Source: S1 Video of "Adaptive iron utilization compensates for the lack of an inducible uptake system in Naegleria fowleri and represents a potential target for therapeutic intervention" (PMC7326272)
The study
The authors grow N. fowleri, a free-living amoeba that can infect the human brain, in iron-rich or iron-deficient medium and test how it obtains and uses iron. One part asks whether feeding on bacteria matters as an iron source, using flow cytometry of amoebae given fluorescent bacteria.

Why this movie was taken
It is the live-imaging companion to that flow cytometry assay. A live amoeba (strain HB-1) was incubated with pHrodo Green E. coli BioParticles, whose dye fluoresces more strongly in acidic surroundings. Dye signal is displayed in blue, over a greyscale brightfield image. Leica SP8 confocal, 63x water objective; one panel, 416 x 416 pixels. A clock is printed at top left, from 16:42:22 to 16:45:43 (about 3 min 21 s). The lower part of the last frame is black. The iron condition of this cell, the time since bacteria were added and the scale are not stated.

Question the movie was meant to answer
How does a live amoeba interact with the bacterial particles around it, and where is the pHrodo signal dim or bright?

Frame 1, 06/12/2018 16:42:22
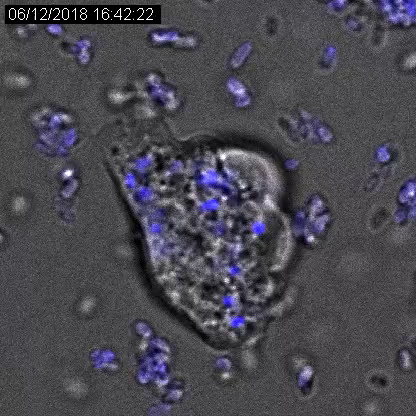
Naegleria fowleri is a crawling amoeba that eats bacteria. Actin drives its blunt pseudopods and also the cups that close around prey; in phagocytes generally, the sealed phagosome is then acidified by proton pumps and receives digestive enzymes, which could free bacterial iron for uptake. The pHrodo on these E. coli particles brightens as pH falls, so it can report passage into acidic compartments, though not digestion or iron release itself. BioParticles are killed bacteria, so any displacement must come from drift or from the amoeba.

This amoeba has already fed. Its granular endoplasm, packed with vesicles and vacuoles, holds about ten compact, strongly pHrodo-positive bodies, probably bacteria in acidified phagosomes, alongside weaker patches that may be less acidic, less loaded or out of focus. Single and clumped particles outside are mostly dimmer but not dark, so signal alone does not prove ingestion.

The cell also looks motile: smooth, organelle-free bulges on one flank resemble the hyaline pseudopods of Naegleria, although the clear pocket beside the lower one could be a vacuole. At another end, a thin, clear margin reaches toward a bacterial clump, and a second clump lies just beyond the bulging flank. One frame cannot show whether either is being captured.

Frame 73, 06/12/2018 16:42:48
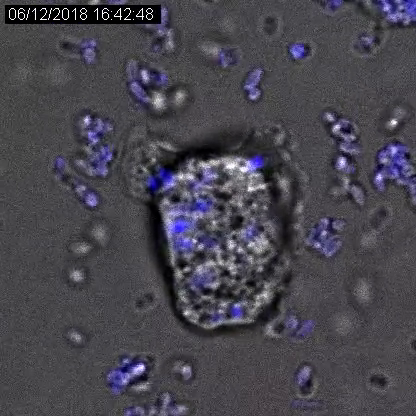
The amoeba is remodelling its body rather than capturing prey. Within about 13 s, the hyaline bulges merge into a clear rim that narrows as granular endoplasm occupies more of that flank; by the end only thin, ruffled margins show there. Meanwhile the tapered body becomes a compact block and its lower end draws up. Actomyosin contraction probably squeezes cytoplasm into regions where the cortex yields, while the bulges retract or are filled from behind. The pocket's quick loss favours hyaline cytoplasm over a stable vacuole, though a contractile vacuole could also have emptied.

Phagosomes ride this flow: one pHrodo-bright body travels to the corner of the former upper bulge. Others enter the opposite, flattened lobe, then gather at its neck as it shrinks. Bodies brighten and fade individually, and focus changes could explain this, so no acidification step is established.

Outside, clumps shift and tumble, including some far from the cell, which suggests drift. The clump beside the bulging flank remains uneaten.

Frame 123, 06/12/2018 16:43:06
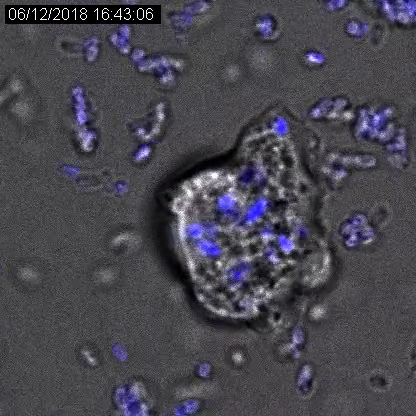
The amoeba now commits to a new front. The thin margins left on the bulging flank fill with granular endoplasm, and within 18 s their upper corner grows into a broad lobe, shifting the cell mass toward that side. The opposite flattened lobe shrinks steadily and is gone by the end. Contraction there probably drives cytoplasm forward, while actin or local cortical weakening lets the new front expand. In the last second a smooth, granule-poor bulge swells lower on the advancing flank, resembling the eruptive pseudopods known from Naegleria.

The pHrodo-bright body at the corner rides to the new lobe's tip, and those at the old lobe's neck return to the main body, so phagosomes follow the cytoplasmic flow. Several central bodies look brighter, but the changing cell shape could bring them into focus.

No capture is visible. The neighbouring clump moves away about as far as the flank advances, perhaps pushed by displaced fluid or simply drifting.

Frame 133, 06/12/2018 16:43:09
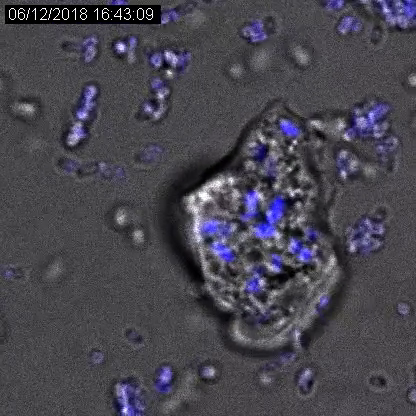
The amoeba drives its new front outward in an eruptive burst. The small smooth bulge elongates along the flank almost at once, then sweeps around the cell's lower end, becoming a broad hyaline crescent within about 3 s. Granular cytoplasm lags behind a sharp boundary, and curved bands persist inside the crescent. This fits fluid pushing out a weakened cortex, with the old actin layer perhaps briefly holding organelles back. Fast actin assembly at the margin could contribute, and brightfield cannot separate the two.

The opposite edge draws in the same direction while some nearby particles stay put, so the cell is truly advancing. Its pHrodo-bright phagosomes shift forward with the endoplasm but stay out of the crescent. A bright spot emerging between two central bodies may be a phagosome moving into focus.

The spreading front meets a small, dim bacterial particle, which ends up overlapping its margin. No cup closes around it, so it may be attached, or lying above or below the cell.

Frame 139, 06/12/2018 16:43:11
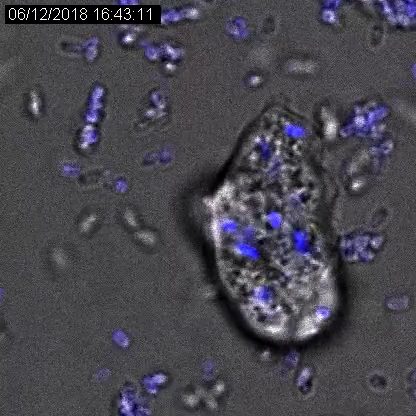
The amoeba now fills the front it has just pushed out. Within about 2 s, granular endoplasm crosses the boundary that held it back and occupies much of the hyaline crescent, whose bands disappear; only a thin clear rim remains. The leading edge barely advances meanwhile, so this is mainly refilling. The opposite corner draws inward and the body becomes a smoother, narrower oval. Rear contraction probably drives the flow as the old cortical barrier breaks down, which strengthens the eruptive-pseudopod reading.

The central pHrodo-bright phagosomes stream toward the new front, one faster than its neighbour. Several nearby bodies fade within a second, more likely by leaving the focal plane than by losing acidity.

The small bacterial particle at the front now lies just inside the cell outline and briefly looks brighter. It could be newly engulfed, but no cup or sealing is visible, and it may still lie above or below the cell. The neighbouring clump stays outside, close to the flank.

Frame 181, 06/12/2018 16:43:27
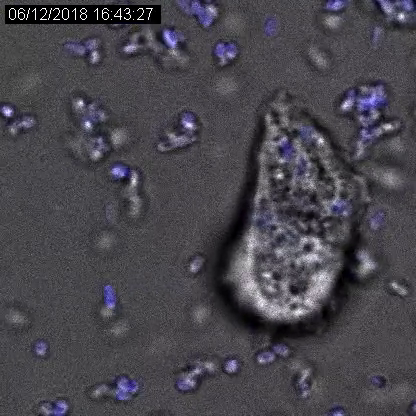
The amoeba stops advancing and settles into a pear shape. Its old side corner draws in within about 5 s, the far end narrows to a ragged tip, and cytoplasm collects in the broad lower end. A clear rim thickens there around the granular endoplasm, briefly widening on one side behind a sharp boundary, yet the cell edge retreats slightly. Pressure or actin assembly may still push hyaline cytoplasm outward without net progress, although the rim is widest just as the phagosomes blur out, so a defocused thick edge could exaggerate it. Meanwhile a thin, organelle-poor margin spreads along the upper flank, perhaps the next site of protrusion.

Most pHrodo-bright bodies in the lower half vanish in the first 3 s, during rapid flow, and the survivors fade in the last few seconds. Movement of the cell or phagosomes out of focus explains this better than simultaneous loss of acidity.

The small particle noted inside the front reaches the margin and then probably sits outside, which argues against engulfment. The neighbouring clump comes against the flank and blurs, with no cup visible.

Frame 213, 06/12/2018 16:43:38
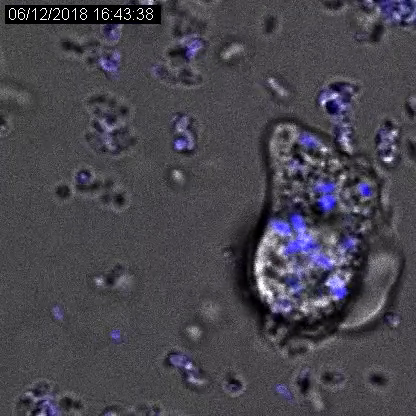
The amoeba holds its position for about 9 s, then erupts sideways. A smooth, organelle-free bulge appears on the lower flank and within about 2 s spreads into a broad crescent, with granular endoplasm and phagosomes held behind a sharp boundary. Pressure probably pushes fluid out where the cortex yields, as in the earlier burst. It emerges below the thin upper-flank margin I suggested as the next site. Thin ruffles also spread from the lower end, while the tapered end shortens and rounds.

Many pHrodo-bright bodies, several rod-shaped like bacteria, reappear progressively in the lower half. Bacteria outside change contrast too, so a focal shift probably brings phagosomes into view, supporting focus rather than lost acidity for the earlier fading. Most exceed the bacteria outside in brightness, consistent with acidic compartments.

The clump resting against the flank disappears within a second as the bulge erupts at that very spot; it could be displaced or hidden, and no engulfing cup is visible. Another clump now touches the upper flank.

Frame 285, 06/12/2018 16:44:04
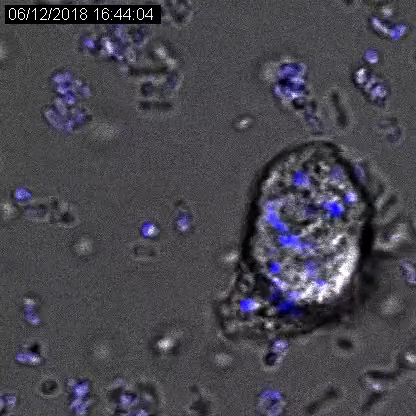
The amoeba abandons its sideways burst and switches to a flatter front at the lower end. The first crescent fills with cytoplasm within about 4 s, and a second smooth bulge swells beside it, blurred and so probably above or below the focal plane. This one shrinks over the following 15 s while the cell edge draws back, so eruption does not guarantee advance. Meanwhile the tapered end forms a cap behind a waist, then is absorbed into a compact oval, probably as contraction drives its cytoplasm into the main body.

On the side opposite the failed bulge, the thin ruffles widen into a granular lobe with irregular edges, which suggests actin-driven spreading rather than a pressure burst. One pHrodo-bright phagosome enters the lobe and others gather at its base; the signal stays strong, consistent with continued acidity.

The clump at the upper flank holds on at first. As the upper end draws down, the clump is pulled inward relative to distant bacteria, and from about 16:43:44 the margin stays drawn out to it as a thin, peaked veil. By about 16:43:54 the veil lets go and the clump springs back and separates intact, which suggests brief adhesion under tension without engulfment. A small rod overlapping the second bulge later emerges outside, so overlap alone does not show uptake.

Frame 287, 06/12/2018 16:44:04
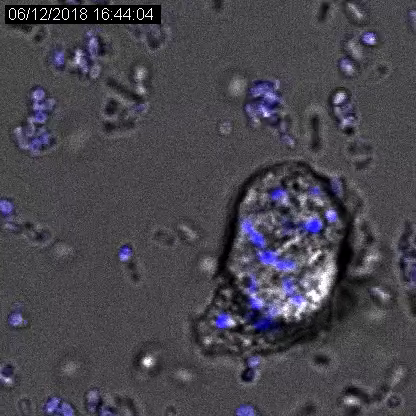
The amoeba essentially holds its shape during this brief moment. It does not crawl: cell and bacteria, near and far, shift together by nearly the same amount, so the field itself probably moved. The ruffled lobe keeps its outline against the main body, showing neither advance nor withdrawal.

Inside, pHrodo-bright phagosomes stay strongly labelled and largely keep their arrangement, including the one in the lobe and the chain along one flank. Cytoplasmic streaming is therefore slow compared with the eruptive phases. One body near the lobe's neck fades and looks stretched while another higher up brightens, changes small enough to come from rotation or focus.

Outside, free rods and small particles tumble individually, probably by Brownian motion. A dim particle on the upper flank and a pair below the lobe keep their places beside the cell, so they may be adhering or merely settled nearby; no cup forms around either.

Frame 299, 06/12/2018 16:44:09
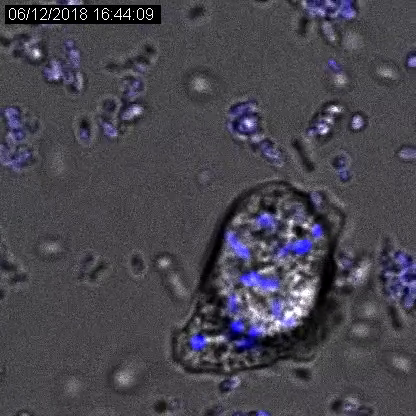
The amoeba still does not crawl: its body drifts in step with distant bacterial clumps. Its activity is confined to the edges. Over about 5 s the notch between the ruffled lobe and the main body smooths out, and thin, organelle-poor margins become clearer along the upper flank and beside the former bulge. Their slow, sheet-like growth suggests actin-driven spreading rather than an eruption, although a focal shift could also sharpen them.

The dim bacterial particle on the upper flank still moves with the cell, and the thin margin there now extends past it. This strengthens adhesion and could precede engulfment, but the sheet may simply pass above or below; no cup closes and the pHrodo signal stays weak.

Inside, the lobe's bright phagosome edges outward while most central bodies keep their arrangement. At the lobe's neck, a blurred signal resolves into separate bright bodies, and a dim neighbour brightens beside an upper phagosome. Rotation or focus could explain both, so no new acidification is shown.

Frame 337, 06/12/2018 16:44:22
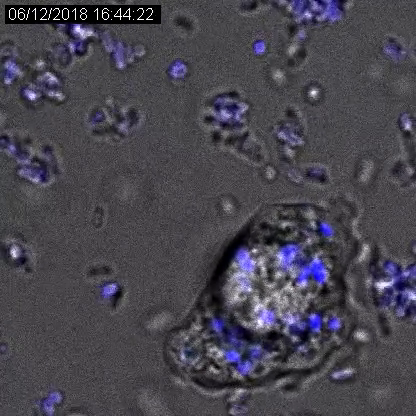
The amoeba stops holding its shape and flattens, spreading along its lower and right-hand flanks. Thin, wavy sheets widen first around the flank facing the large clump, then granular endoplasm moves in behind them. The thick, dark cell edge there softens, as expected if a steep side becomes shallower. This gradual growth over about 13 s, without an eruptive crescent, strengthens the case for actin-driven spreading. The upper end draws down and flattens, probably supplying cytoplasm to the new margins.

Phagosomes follow this flow: the central pHrodo-bright pair moves toward the lower end, then sideways, and separate bodies end up in the newly filled flank. The lobe's bright phagosome fades over the last few seconds while its neighbours stay bright; it probably leaves focus, although a change in pH cannot be excluded.

The dim particle on the upper flank comes to lie inside the cell outline within about 4 s, and its weak pHrodo signal fades instead of brightening. The sheet may cover it or it may have been taken up without acidifying yet; no cup closes, so its fate is unresolved. The sheet nearly reaches the large clump, but no cup encloses it.

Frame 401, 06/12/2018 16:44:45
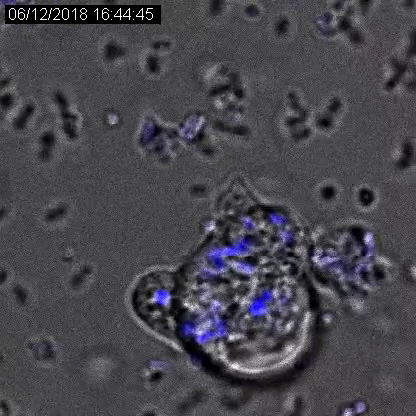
The amoeba switches from thin spreading sheets to pressure-type bursts. It stays flattened for about 8 s. A smooth, organelle-free bulge then swells against the large clump and pushes the clump's near side outward rather than enclosing it. Much of this bulge stays clear for about 5 s. At 16:44:35 a larger bulge erupts at the lower end, and within half a second granules flood the rest of the first; a pressure surge or collapse of the old cortical barrier could link the two. Granules progressively occupy the second bulge too, leaving curved bands and a clear rim. Rear contraction probably supplies the flow: the upper end thins to a pointed tip, the body rounds up with a steep, dark edge, and the side lobe is left as a necked knob. The final shift of cell and bacteria together is field movement, not crawling.

With that flood, pHrodo-bright bodies appear along the first bulge's inner edge, probably phagosomes swept in, and fade within about 2 s. The lobe's faded phagosome, meanwhile a blurred haze, sharpens into a bright body within about 2 s while its neck neighbour moves off. Focus explains this better than lost and renewed acidity.

The large clump now touches the flank but stays dim and outside, with no visible cup.

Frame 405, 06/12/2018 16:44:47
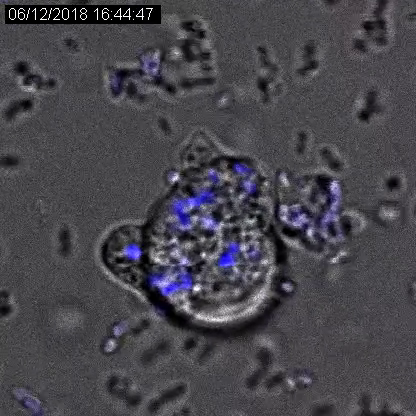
The amoeba pauses again after its burst. It does not crawl in these 2 s, because its body, the large clump and distant bacteria shift by nearly the same amount, so the field itself is still moving. The one clear change is slow refilling of the lower bulge: granular endoplasm edges further into it and narrows the banded zone behind the clear rim, while the rim gains no ground. Internal flow therefore continues briefly after protrusion stops. The pointed upper tip and the knob-like lobe keep their shapes.

The main pHrodo-bright phagosomes largely hold their arrangement and signal, including the one in the lobe, so acidity probably persists, with no sign of new acidification.

The large clump keeps its contact with the flank, dim and outside. A small particle on the upper flank also moves with the cell but remains at its edge, as if attached; if it is the one lost earlier, it was not engulfed. Another slips down along the opposite lower flank, showing that contact alone need not hold prey.

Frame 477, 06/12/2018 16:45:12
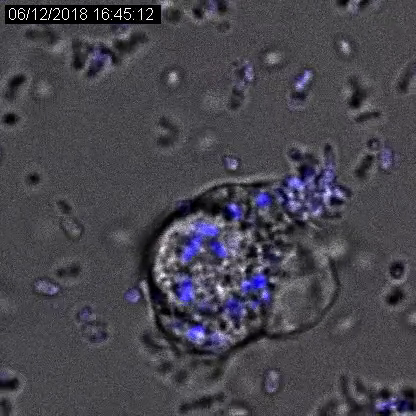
The amoeba gathers itself, then erupts in new directions. Within about 13 s the knob-like lobe and pointed upper tip are absorbed into a rounder body, probably by cortical contraction. Before this finishes, at about 16:44:56, a smooth bulge swells at the lower end, and it fills with endoplasm by about 16:45:07. As it fills, a small bleb appears on the flank below the large clump; about 3 s later a second bleb bursts out beside it and the two merge into a broad hyaline lobe. The faint boundary inside it marks where they met. Distant clumps stay almost still while the upper end draws down, so this is real, if modest, cell movement.

The phagosomes keep their pHrodo signal: the lobe's body rejoins the others, some enter the filled lower bulge, and one nears the clump, but none enters the newest lobe.

Granular cytoplasm and a thin margin spread up to the clump, now overlapping its edge. This is the closest contact yet, but no cup is visible. The clump looks brighter, as do free bacteria, so focus explains this better than acidification. A single dim particle stays on the upper flank throughout these 25 s, so contact can last without visible uptake.

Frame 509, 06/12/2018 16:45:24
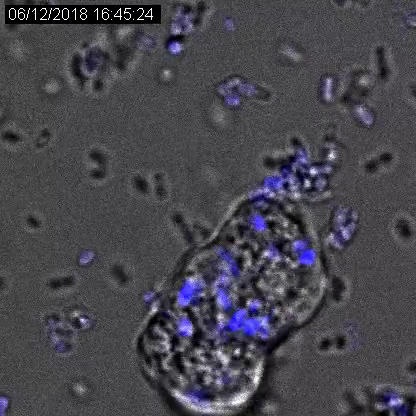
The amoeba turns its sideways burst into directed movement toward the lower end. Endoplasm fills the broad hyaline lobe over about 8 s, its internal boundary disappears, and a pHrodo-bright pair moves in. Around 16:45:18, a fresh smooth bleb erupts at the lower end. A second bulge spreads beside it, and both fill within 4–6 s into one large granular front. The compact body elongates and its thick, steep side flattens, while the opposite end narrows against the clump. Contraction there probably drives cytoplasm forward; distant clumps stay almost still, so the cell itself advances.

Phagosomes follow the flow, and several gather at the new front's neck. One bright body enters the front but is no longer distinct at the end, probably because it left focus.

The large clump stays attached to what is now the rear, drawn slightly toward the narrowing tip. This favours adhesion over chance contact. Particles at the junction look brighter, but they may overlap the cell or have come into focus, and no cup is visible.

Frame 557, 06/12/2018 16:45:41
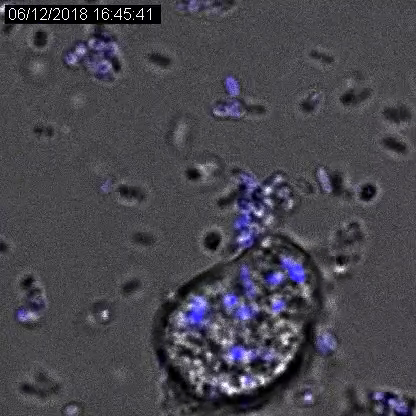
The amoeba finishes its advance by pulling its rear toward the stalled front. Over about 17 s the narrow end shortens and the side notch smooths out, leaving a broad, rounded body with a steep, dark edge. The lower end gains no ground and draws back slightly late on, so rear contraction probably drives cytoplasm into a front that widens rather than extends.

The large clump is carried along with the retracting rear and swings into a stalk-like position, while distant clumps barely move. This is the strongest evidence so far that it adheres to the cell. The rear of crawling amoebae, the uroid, often collects sticky particles, so this may be trailing cargo; no cup is visible.

The rear phagosomes stay strongly pHrodo-positive, consistent with lasting acidity. The bright group at the neck disperses and fades as cytoplasm enters the front; a bright body then reappears there, which focus explains better than lost and renewed acidity. The clump's side near the cell is brighter than the rest but gains little during these 17 s, so contact brings no visible acidification; overlap or loading could explain the difference.

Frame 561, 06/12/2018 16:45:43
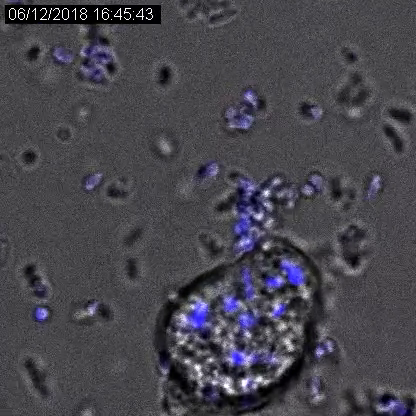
The amoeba pauses after its advance. Over about 2 s its outline and the stalk-like clump at its rear barely change, so rear contraction has stopped or is too slow to see. The only hint of new protrusion is at the lower end, where a thin, irregular margin becomes clearer on one side, perhaps an actin-rich sheet starting to spread. Near the right flank, where the side notch closed, a small, rounded, granule-free area remains. It could be a remnant of the clear rim or a filling contractile vacuole, which Naegleria uses to expel water, but the interval is too short to show a cycle.

The phagosomes keep their places and strong pHrodo signal, consistent with continued acidity. Outside, free rods turn and change brightness; one looks compact and bright, probably because it is end-on or in focus, so brightness alone does not prove acidification.

The clump keeps its contact and arrangement while nearby single bacteria tumble, which supports adhesion. No cup encloses it, so this meal remains uncaptured.

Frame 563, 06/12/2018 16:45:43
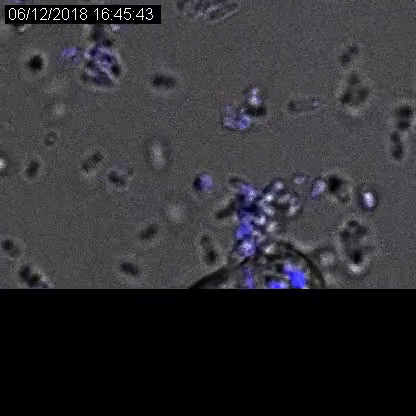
The amoeba's rear stays quiet in this last fraction of a second. Its tip and the attached clump shift together by only a small amount, similar to the jitter of some distant clumps, so no crawling or renewed contraction is shown. The clump keeps its stalk-like arrangement, including a side rod, while nearby single bacteria turn freely. This fits adhesion, but no cup is visible.

The two strongly pHrodo-positive bodies at the rear keep their places and brightness, consistent with phagosomes that remain acidic. Outside, one free rod loses most of its signal as it moves and another looks compact and brighter. Neither is inside a cell, so orientation or focus probably explains such changes.

The front half was not recorded in this frame, so the thin margin and possible contractile vacuole remain untested. Overall, the movie supports earlier feeding, with the strongest signal inside the cell, but shows no complete engulfment or clear acidification step.

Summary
*Naegleria fowleri* crawls by actomyosin-driven reshaping and eats bacteria by phagocytosis. In phagocytes generally, sealed phagosomes are then acidified, which brightens pHrodo. This amoeba had already fed: from 16:42:22 it held about ten strongly pHrodo-positive bodies, probably bacteria in acidic phagosomes.

The cell repeatedly changed front. Smooth, organelle-free bulges erupted within seconds and usually refilled with endoplasm (16:43:06–16:43:11, 16:43:36–16:43:42, about 16:44:30–16:44:45, 16:44:56–16:45:24), probably pushed by cortical contraction. One bulge withdrew by 16:44:04. Between bursts, thin ruffled sheets spread more slowly (about 16:43:38–16:44:22), suggesting actin-driven growth. From about 16:45:17 the cell advanced, then drew in its rear until 16:45:41.

Phagosomes were carried by cytoplasmic flow and usually entered new fronts with or after the granules. Bodies faded and reappeared, mostly explained by focus. A bulge pushed against a large bacterial clump from about 16:44:31; the cell overlapped its edge at 16:45:12 and the clump trailed behind the rear by 16:45:41.

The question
Partly answered. The amoeba touches bacterial particles, pushes margins against or past them and carries one clump at its rear (16:45:12–16:45:43), but no cup closes and no particle is visibly engulfed. An earlier clump was held by a thin veil of margin from about 16:43:44, then separated intact at about 16:43:54. One small flank particle came to lie inside the outline after 16:44:09 without brightening; its fate is unresolved.

The brightest pHrodo signal lies in compact bodies within the granular endoplasm, about twice as strong on the display as the brightest free bacteria (clearest at 16:43:11, 16:44:09 and 16:45:12). It is nearly lost around 16:43:25–16:43:28, when they probably leave focus. Free bacteria and clumps are mostly dimmer, though not dark. This supports earlier uptake into acidic compartments. The clump brightened between about 16:44:57 and 16:45:09, as free bacteria sharpened too; its side near the cell then stayed brighter without further gain, so overlap, focus or loading could explain it. Acidification of a newly captured particle, digestion and iron release are not shown.

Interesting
1. The amoeba seems to alternate between eruptive bulges and slow ruffled sheets, perhaps pressure-driven and actin-driven protrusion. The related *N. gruberi* uses both membrane blebs and actin-rich protrusions (PMC13598255). Confidence is moderate, since brightfield shows no actin. Live actin and myosin markers, with myosin or Arp2/3 inhibitors, could test whether the two forms depend on different machinery.

2. The large clump stays attached and is dragged by the retracting rear, and an earlier clump was pulled inward before it sprang free, while other particles slip away. Adhesion is likely; whether the rear is specialised for it, as a sticky uroid, or the clump was simply left behind is a guess. Tracking many contacts in 3D, with beads of different surface chemistry, would show where particles stick and whether attachment leads to uptake.

3. Granules and phagosomes are held behind sharp boundaries in fresh bulges, then flow in within seconds (16:43:09–16:43:11); at 16:44:35 one bulge flooded in half a second as another erupted. The old cortex may act as a temporary sieve. Confidence in the delay is high, in the cause low. Simultaneous imaging of cortical actin, membrane and phagosomes could show whether flow starts when that layer breaks down.

